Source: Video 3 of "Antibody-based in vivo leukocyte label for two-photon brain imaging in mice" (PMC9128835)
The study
The authors inject fluorophore-conjugated anti-CD45.2 antibody, which binds a surface protein of mouse leukocytes, into the bloodstream of wild-type BALB/c mice. They test dosing and two-photon imaging of leukocytes in small vessels of the cerebral cortex, in healthy mice and after a venous microstroke.

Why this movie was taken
It belongs to the description of the label in cortical capillaries, before the stroke experiments. The mouse is anaesthetised and imaged through a window over the somatosensory cortex (thinned-skull or skull-removed; not stated for this movie). There is a single panel. Grey/white is most likely the intravascular dextran dye and red the antibody label, but the display colours and the fluorophore pair are not stated. Yellow ellipses and a green arrow were added by the authors and are not explained. Scale bar 50 µm. There are 100 frames; frame interval and depth are not given.

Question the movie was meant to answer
Where, and how often, do labeled leukocytes appear in the capillaries of this field over time?

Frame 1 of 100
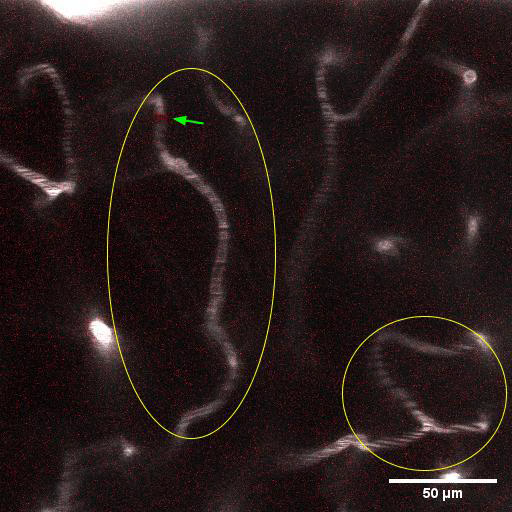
Blood is flowing through a cortical capillary bed, and one antibody-labelled cell, probably a leukocyte in transit, lies in the upper part of the long winding capillary. Endothelial tubes about as wide as a blood cell carry plasma, presumably marked here by dextran, and red cells, which exclude the dye. The dark bands crossing most capillaries are therefore red cells in file. The slanted streaks in the segments at the far left and lower right arise because cells move while the laser scans, so these vessels are perfused. The very bright structure at the upper edge is probably a larger vessel, and the isolated bright spots are probably vessels crossing the focal plane.

Anti-CD45.2 binds a leukocyte surface protein, so it should pick out these rare cells among the many red cells. Leukocytes are stiffer and larger than red cells; in other capillary studies they deform to pass, slow the red cells behind them and sometimes plug the vessel. The arrowed signal is a short band, only about 4–5 µm long, filling the lumen where the plasma signal dips. A cell caught moving over a few scan lines could look this thin, but one frame cannot separate transit from arrest. The other capillaries, including the circled branching group, show no distinct labelled cell; scattered specks are detector noise. Later frames will test how often, and where, such cells appear.

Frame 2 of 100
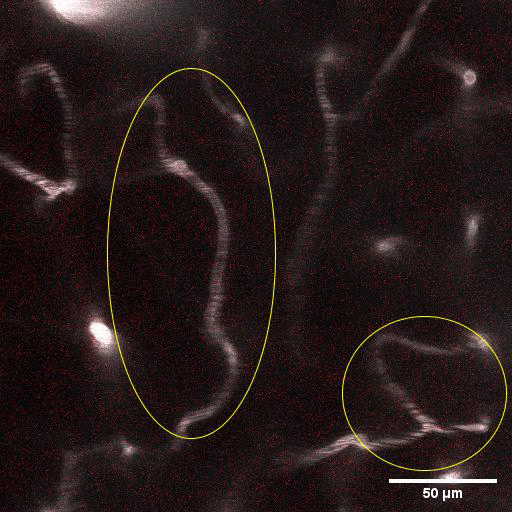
The labelled cell was passing through rather than lodged: by this frame it has left its position in the upper part of the winding capillary, and plasma signal again fills the lumen there. This favours transit over arrest, the question left open by the first frame. The capillary is still in focus, so a focal shift is unlikely to explain the loss.

No distinct labelled cell appears further along this vessel or in the other capillaries, so the leukocyte was probably carried out of the imaged segment. It could have left by the nearby upper bend, about 10 µm away, by the faint side branch that joins about 30 µm below that bend, or along the remaining visible length, more than 150 µm. Two frames do not show flow direction, and without a frame interval no speed can be given.

Red-cell banding continues along the capillary, so the passage left no visible plug behind it. The slanted streaks in the lower-right branches likewise show continued perfusion.

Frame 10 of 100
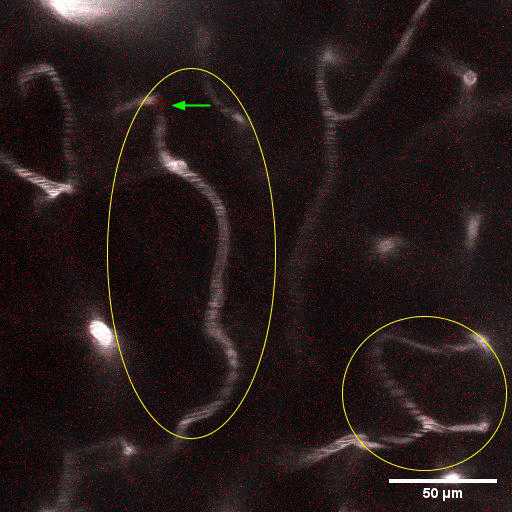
Further labelled cells, probably leukocytes, have entered the winding capillary, so the first was not an isolated passage. At frame 4 an antibody band only about 2 µm deep crosses the lumen some 12 µm beyond the side-branch junction. A bright plasma pocket borders it on the junction side, while the lumen on the other side is dimmer. The cell is gone at frame 5. In other capillaries a slow leukocyte holds red cells behind it and leaves a plasma gap ahead, which here would mean flow toward the junction, but that is a guess.

At frame 6 a diffuse antibody signal lies about 15 µm beyond the upper bend while the upper limb fills with smooth plasma, so a cell probably sat out of focus in the continuation of the vessel. A weak tint at the lower bend, where a faint branch joins, is less certain. At frame 10 another cell, about 5–6 µm long, fills the upper bend, which was open at frame 9. Plasma brightens in both adjoining limbs.

In the small ring-shaped vessel at upper right, antibody signal replaced much of the plasma signal at frame 3, so a leukocyte probably passed there too. The circled branching group showed no distinct labelled cell.

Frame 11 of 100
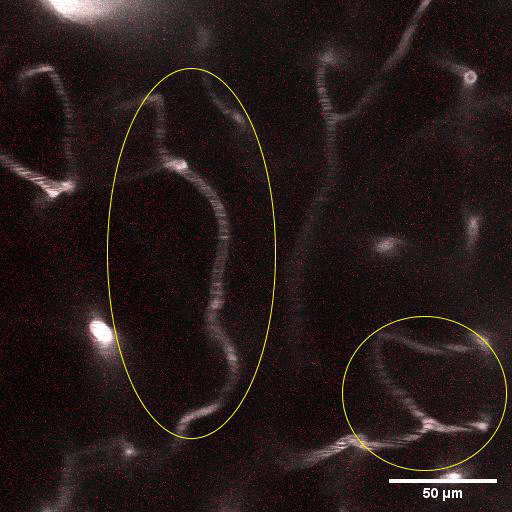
The labelled cell at the upper bend has passed on within one frame: the bend is open again, with plasma signal across the lumen where the leukocyte sat. Each in-focus cell seen in this capillary so far was gone by the next frame, which fits brief transit of circulating leukocytes rather than adhesion or plugging.

The red-cell file has closed up behind or around it. The limb beyond the bend has lost its bright stretch of plasma, and the descending segment, smooth while the cell was present, is banded again. This supports the idea that the leukocyte locally disturbed red-cell spacing, although red-cell density also fluctuates without one.

No labelled cell is distinct elsewhere, so its route out is unknown. It could have left through the continuation beyond the bend, by the side branch, or down the capillary.

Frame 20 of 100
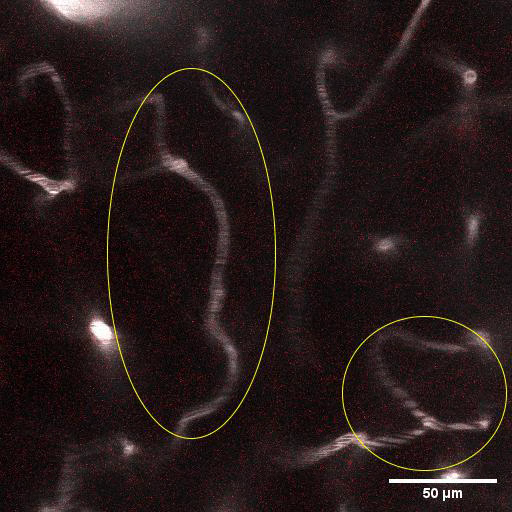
Two more labelled cells, probably leukocytes, passed through the winding capillary beyond the side-branch junction. At frame 12 one crosses the lumen about 45–50 µm beyond the junction, and at frame 15 another sits just above the lower bend, roughly 100 µm along the vessel from the upper bend. No labelled cell is distinct here at frames 13, 14, 16 or 17, so each passage again looks like transit. With no cell tracked in between, these are probably separate arrivals, though one cell seen twice cannot be excluded and flow direction stays unknown.

Both bands are only about 2–3 µm deep, less than a leukocyte's diameter. The cells were probably moving fast relative to the scan, so their length is distorted. Red-cell banding persists afterwards, with no sign of a plug.

At frame 20, a faint, diffuse antibody signal lies about 25 µm below the ring-shaped vessel. It may be a labelled cell out of focus in a connecting vessel, but this is tentative. The circled branching group still shows no distinct labelled cell, so passages remain concentrated in the winding capillary.

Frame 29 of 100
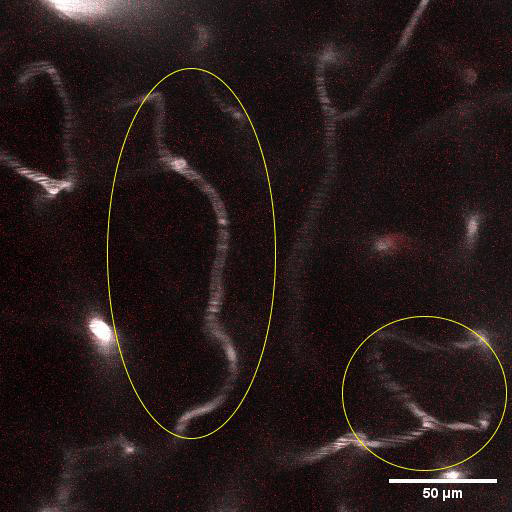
A labelled cell, probably a leukocyte, appears in another vessel outside the circled areas, beside an isolated vessel spot about 85 µm from the ring-shaped vessel. Its antibody signal is blurred and roughly 10 µm wide, and the plasma signal dips, so it is probably a cell slightly out of focus. Whether it is stalled needs later frames.

The ring-shaped vessel changes too. Its ring of signal is probably plasma lining the wall around a core of red cells, and it was present at frames 26 to 28. At frame 29 the plasma signal falls to less than half and the adjoining limb dims, while neighbouring capillaries stay sharp, so a focal shift is unlikely. Antibody signal is weak in the limb and barely above background in the ring itself, unlike the clear signal at frame 3. A leukocyte at the edge of the focal plane could explain this, but so could a train of packed red cells alone.

The faint signal of frame 20 was gone at frame 21, consistent with transit. The winding capillary and circled branches show continued red-cell banding but no distinct labelled cell.

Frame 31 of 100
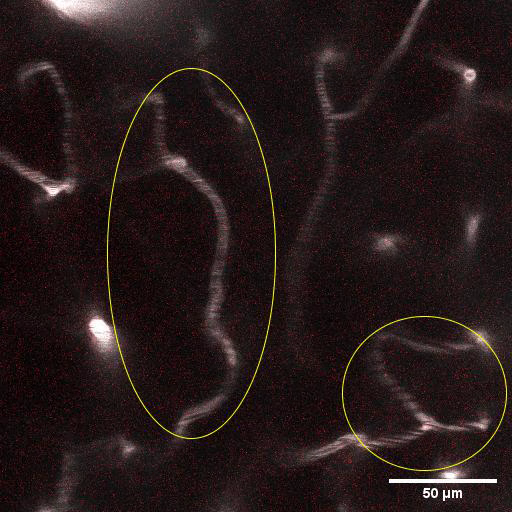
The leukocyte beside the isolated vessel spot was not stalled: its blurred antibody signal had gone by frame 30 and stays gone at frame 31, while the plasma signal persists, as expected if the cell was carried off through a slightly out-of-focus segment.

In the ring-shaped vessel, plasma again lines the wall around a darker core, probably of red cells, and the adjoining limb has brightened. Whatever displaced the plasma at frame 29 therefore also moved on quickly. This recovery shows that flow continued, but it does not tell a leukocyte from a long train of red cells, because the antibody signal there was weak.

A faint antibody tint in the blurred vessel beside the ring is too close to noise to count as another cell. Red-cell banding continues in the winding capillary and circled branches, with no distinct labelled cell.

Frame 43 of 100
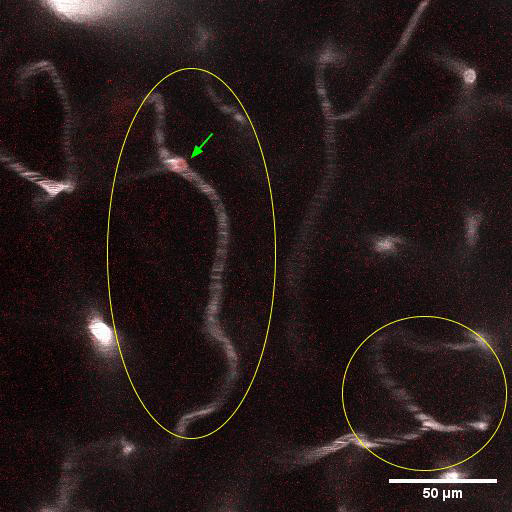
Two more labelled cells, probably leukocytes, reach the side-branch junction of the winding capillary, about 30 µm below the upper bend. At frame 39 one lies just beyond the junction, where antibody signal replaces plasma across the lumen and the junction itself fills with bright plasma, the same arrangement as at frame 4. This fits a cell that nearly blocks the tube, with a red-cell-poor pocket beside it. A weaker signal overlies the capillary just below the lower bend in the same frame, perhaps a second cell partly out of focus where the faint branch joins. Both sites are clear at frame 40. The cell at frame 43, about 5–6 µm across, is therefore probably a new arrival.

This later cell overlaps the plasma signal, perhaps because the wider junction leaves room around it. In other capillary networks leukocytes slow at branch points, which would make them easier to catch here, but that is a guess.

A diffuse antibody signal about 15–20 µm from the upper bend at frame 43 is probably another labelled cell out of focus. As at frame 6, plasma brightens in the upper limb beside it. The circled branches still show red-cell traffic but no distinct labelled cell.

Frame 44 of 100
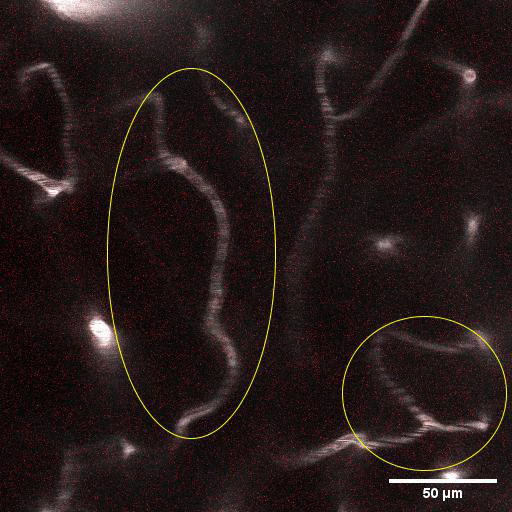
The leukocyte at the side-branch junction has moved on within one frame. Plasma again spans the lumen where it sat, and red-cell banding crosses the junction, so widening at the branch point did not hold this cell for long. A faint antibody tint remains there, but it is too weak to count as a lodged cell.

The diffuse antibody signal near the upper bend has gone too, and a dim vessel continuing from the bend is now visible where it lay. That cell was therefore probably inside this slightly deeper or shallower continuation of the winding capillary, displacing its plasma. If so, two leukocytes were in the same route about 50 µm apart at frame 43. A small focal change could also have revealed the segment, since the side branch has dimmed and one circled branch has sharpened.

Neither cell can be followed out, so flow direction remains unknown. Elsewhere red cells keep flowing, with no distinct labelled cell.

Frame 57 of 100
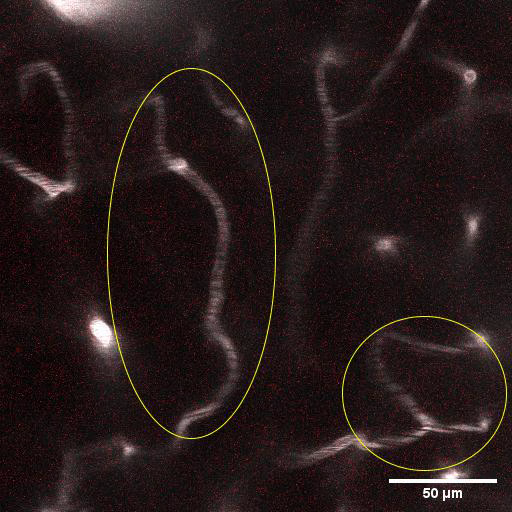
Labelled cells, probably leukocytes, cross three vessels in consecutive frames. At frame 52 a blurred antibody signal lies in a dim vessel beside the large bright one, about 35 µm from the upper bend of the winding capillary. At frame 53 another, roughly 7 µm wide, covers the upper end of the branched capillary between the winding capillary and the ring-shaped vessel, about 30 µm from its branch point, where the vessel probably turns out of the focal plane. At frame 54 a band about 2 µm deep crosses the winding capillary some 24 µm above the lower bend. Each site is clear in the frames before and after, which fits transit rather than adhesion. The vessels are not visibly joined here, so these are most simply three cells.

In the winding capillary, plasma brightens at the side-branch junction at frame 57 with no distinct labelled cell beside it. A bright pocket can therefore form without a visible leukocyte, probably from uneven red-cell spacing at the branch, which weakens its use as a sign of blockage. Red-cell banding continues there and in the circled branches, where no labelled cell is distinct.

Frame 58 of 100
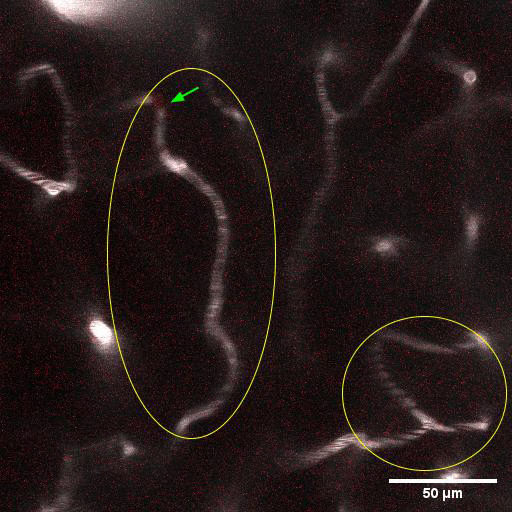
A newly arrived labelled cell, probably a leukocyte, now fills the upper bend of the winding capillary. The bend was open to plasma at frame 57. The arrowed antibody signal, weak and about 6–7 µm across, sits where the plasma signal drops out, as expected of a cell spanning the lumen.

Plasma brightens on both sides of the cell: in the dim continuation beyond the bend, and in the descending limb, which loses most of its red-cell banding down to the side-branch junction. The cell at frame 10 showed the same pattern at this bend, which strengthens the idea that a leukocyte disturbs red-cell spacing here. With brightening on both sides, it does not reveal flow direction, and a small focal change could contribute to the continuation.

The bright pocket stays at the junction across both frames, so branch geometry probably helps to set it. Red-cell banding persists further along and in the circled branches, where no labelled cell is distinct. Transit or arrest awaits later frames.

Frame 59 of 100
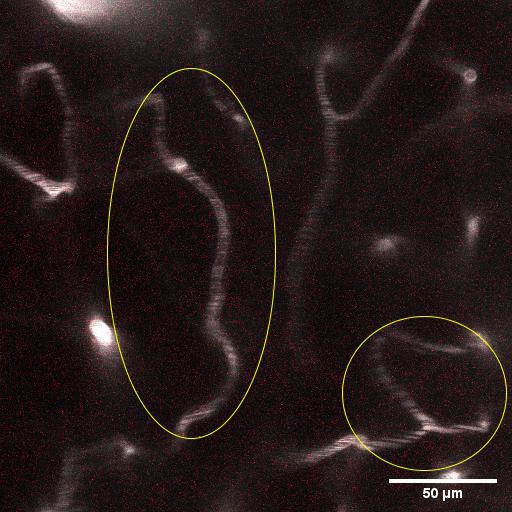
The leukocyte at the upper bend passed on within one frame, so it too was in transit and not lodged. Plasma signal again traces the whole turn where the cell had displaced it, and no labelled cell is distinct further along the capillary, in its side branch or elsewhere, so its exit route remains unknown.

Red cells have refilled the vessel on both sides of the bend: the descending limb has dimmed and regained its banding, and the continuation beyond the bend has dimmed too. The same recovery followed the cell at frame 10, so the red-cell-poor stretch here probably travels with the leukocyte, although a slight focal change could add to the dimming of the continuation.

The bright plasma pocket at the side-branch junction is shorter but outlasts the cell. Since it also preceded the cell, it probably reflects how red cells space themselves at the branch. The circled branches keep their red-cell streaks.

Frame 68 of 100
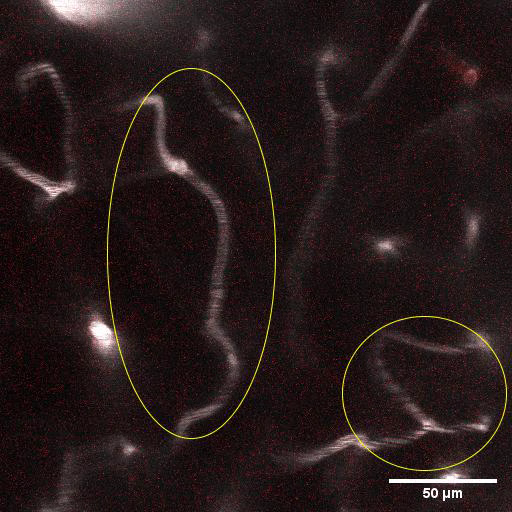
Labelled cells, probably leukocytes, keep crossing the winding capillary: one just above the lower bend at frame 62, one at the upper bend at frame 65, and one about 35 µm beyond the side-branch junction at frame 67. These are at least two cells, because a single cell visiting those sites in that order would have to reverse. The bands at frames 62 and 67 are only about 3 µm deep, again suggesting fast motion during the scan. All three sites carry plasma at frame 68, so none lodged. At frame 63 a diffuse antibody signal lies at the mouth of the side branch while the junction fills with very bright plasma, so a cell, perhaps the one of frame 62, was probably out of focus there. The side branch is thus a likely route too.

At frame 68 antibody signal fills the ring-shaped vessel and part of its adjoining limb, while plasma signal collapses, as at frame 3. Leukocytes therefore probably use this route repeatedly.

The upper limb now fills with smooth, bright plasma without a distinct cell. The same filling accompanied an out-of-focus cell beyond the bend at frames 6 and 43, but the antibody tint there is now too faint to confirm one. The circled branches show no distinct labelled cell.

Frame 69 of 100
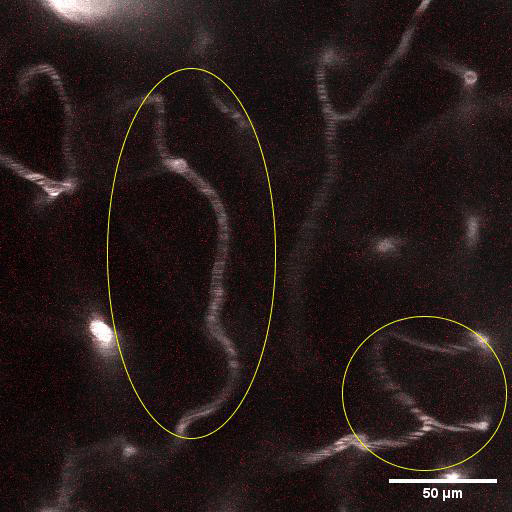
The leukocyte in the ring-shaped vessel has been carried on within one frame, so this passage, like the one at frame 3, was transit and not a plug. Plasma again lines the wall around a dark core, probably of red cells, and the adjoining limb has regained its plasma signal as the antibody signal vanished. This supports a leukocyte briefly displacing plasma along this short segment.

Red cells have re-entered the upper limb of the winding capillary, which dims and regains faint banding. Its smooth plasma stretch was therefore short-lived, probably a passing gap in the red-cell file, while the bright pocket at the side-branch junction persists. In the neighbouring branched capillary, plasma now fills the link into the branch point, which was dim before, probably because red-cell spacing shifted there too, though a slight focal change could contribute. No labelled cell is distinct anywhere, including the circled branches.

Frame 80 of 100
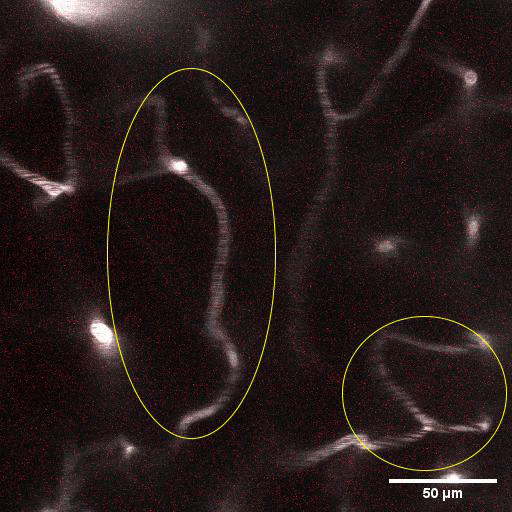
Two more labelled cells, probably leukocytes, cross the winding capillary. At frame 73 antibody signal replaces plasma across the lumen about 20 µm above the lower bend, and by frame 75 plasma and red-cell banding are back. At frame 79 another fills the upper limb about 11 µm above the side-branch junction, with bright plasma in the upper bend and the continuation beyond it, and it has left by frame 80. Thin bands near the lower bend at frames 15, 54, 62 and 73 suggest that leukocytes use this route repeatedly. If the image is scanned downward, such flattening most simply fits cells moving against the scan, from the lower bend toward the junction, though very fast movement the other way could also do it.

At frame 80, just after the second cell leaves, the junction fills with much brighter plasma and the side branch becomes clearer than in any earlier frame, while the upper bend dims. No labelled cell is distinct there, so a red-cell-poor pocket is now passing the branch and probably entering the side branch. That the leukocyte left this gap behind is a guess, and a slight focal change may contribute. The circled branches keep their red-cell streaks, again without a distinct labelled cell.

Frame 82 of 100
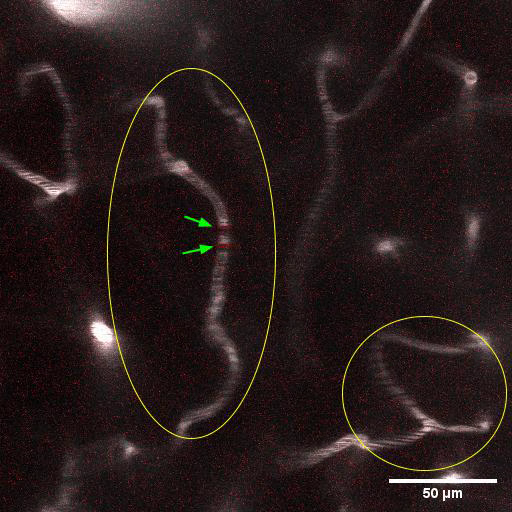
Two labelled cells, probably leukocytes, are now travelling close together through the winding capillary, roughly 35 and 45 µm beyond the side-branch junction. Neither was distinct at frame 81. Each antibody band crosses the lumen where plasma signal drops, and plasma lies between them, so two cells about 9 µm apart is the simplest reading. One fast cell recorded twice is possible if each frame averages several scans, but that should leave more plasma signal within the bands. The bands are only about 2 µm deep, which again suggests fast movement rather than arrest, though later frames must confirm it. Such close spacing could be chance, or a slower cell may have let another catch up, which is a guess.

The bright plasma pocket at the junction had largely dispersed by frame 81, which supports a passing red-cell-poor gap. Plasma now brightens the upper limb and bend, while red-cell banding continues below the pair. The circled branches show no distinct labelled cell.

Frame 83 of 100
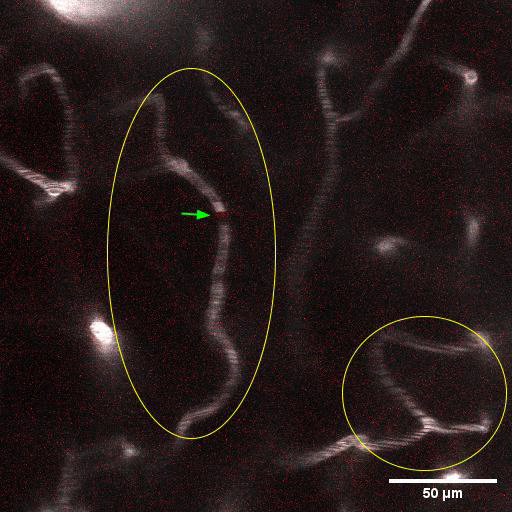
The close pair of leukocytes has moved on, and a single labelled cell now crosses the winding capillary about 30 µm beyond the side-branch junction, so neither member of the pair was lodged where it was seen. The cell lies only about 6 µm nearer the junction than the nearer of the pair, but it is probably a third cell in quick succession. Cells flattened to 2 µm by motion during the scan should travel much further than that in one frame. If each frame averages several scans, a lingering member of the pair is harder to exclude.

The antibody band is about 3–4 µm deep, and plasma signal drops across the lumen there. A short bright plasma pocket borders it on the junction side, while banded red cells follow on the other. If red cells trail a leukocyte, as in other capillaries, this fits flow toward the junction, still tentatively. The upper limb dims as the side branch becomes clearer, so red-cell spacing or a slight focal change may contribute. The circled branches show no distinct labelled cell.

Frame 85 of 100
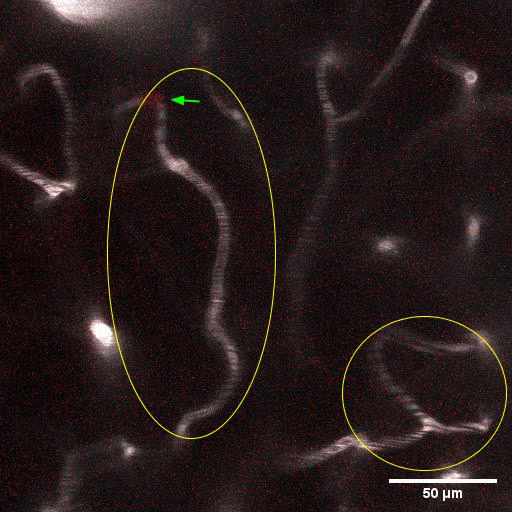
Leukocytes are now crossing the winding capillary in a cluster, with at least one labelled cell in each of four consecutive frames, 82 to 85. The cell of frame 83 has left its site. At frame 84 a thin antibody band, about 2 µm deep, replaces plasma about 13 µm above the lower bend, and at frame 85 a cell roughly 9 µm long fills the upper bend. One cell visiting all three sites would have to reverse, so these are at least two. The last two sightings could be one cell that travelled about 100 µm toward the bend.

Red-cell banding lies on the junction side of the frame 84 cell, without the bright pocket seen beside the frame 83 cell, so that clue to flow direction is weakened. The cell at the bend again comes with brighter plasma in both adjoining limbs, as at frame 58, probably from altered red-cell spacing. The circled branches show no distinct labelled cell.

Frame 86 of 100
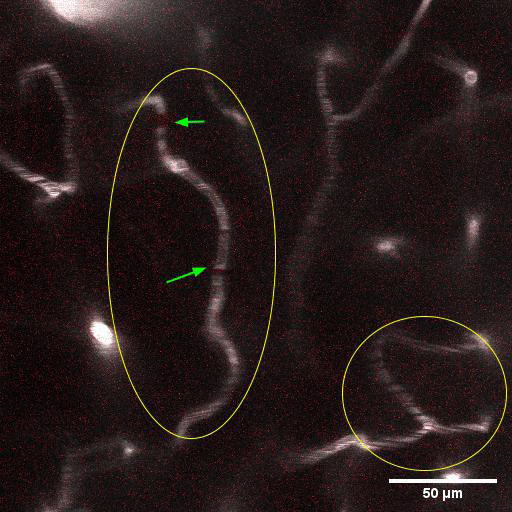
Leukocyte traffic through the winding capillary continues for a fifth consecutive frame, with two labelled cells, probably leukocytes, in it at once. One fills the upper limb about 10 µm below the upper bend, and the other crosses the lumen about 55 µm beyond the side-branch junction. Plasma signal drops at both. A thin dark gap about 19 µm nearer the junction carries too little antibody signal to count as a third.

The bend has reopened to plasma, so the cell of frame 85 did not lodge there. It may have moved on to the upper-limb site, or left as another cell arrived.

The upper cell is about 6 µm deep, the lower only about 2 µm. Cells near the bend have usually looked fuller than those beyond the junction, although both stretches run along the same scan axis. Flow is therefore probably slower in the upper limb, as expected if the side branch carries part of the blood. The circled branches show no distinct labelled cell.

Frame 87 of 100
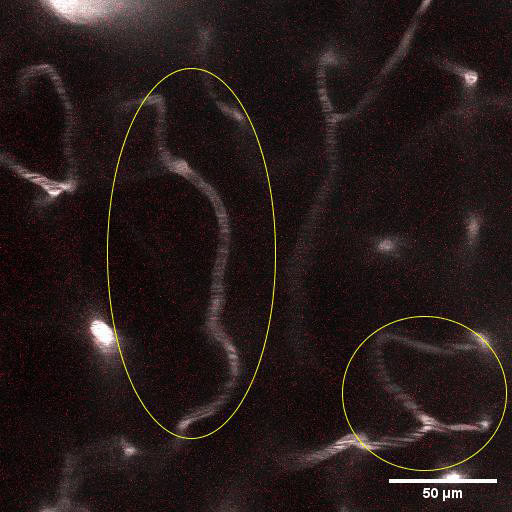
The run of leukocytes through the winding capillary has paused. Both cells of frame 86 have left, and plasma and banded red cells fill the upper limb and the stretch beyond the junction where they sat. The fuller upper cell cleared as promptly as the thin lower one, so even if flow is slower in the upper limb, it did not hold the cell there. Five consecutive frames with labelled cells therefore probably reflect several transits close together and not a plug, though neither exit route is visible.

Red cells have refilled the upper limb and bend, which dim and regain fine banding, as after the cells of frames 10 and 58. The plasma pocket at the junction shrinks but persists. Plasma also fills the core of the ring-shaped vessel, probably a brief gap in its red cells.

The circled branches keep their red-cell streaks, and no antibody signal rises above background in any of their limbs, so no leukocyte passage can be claimed there.

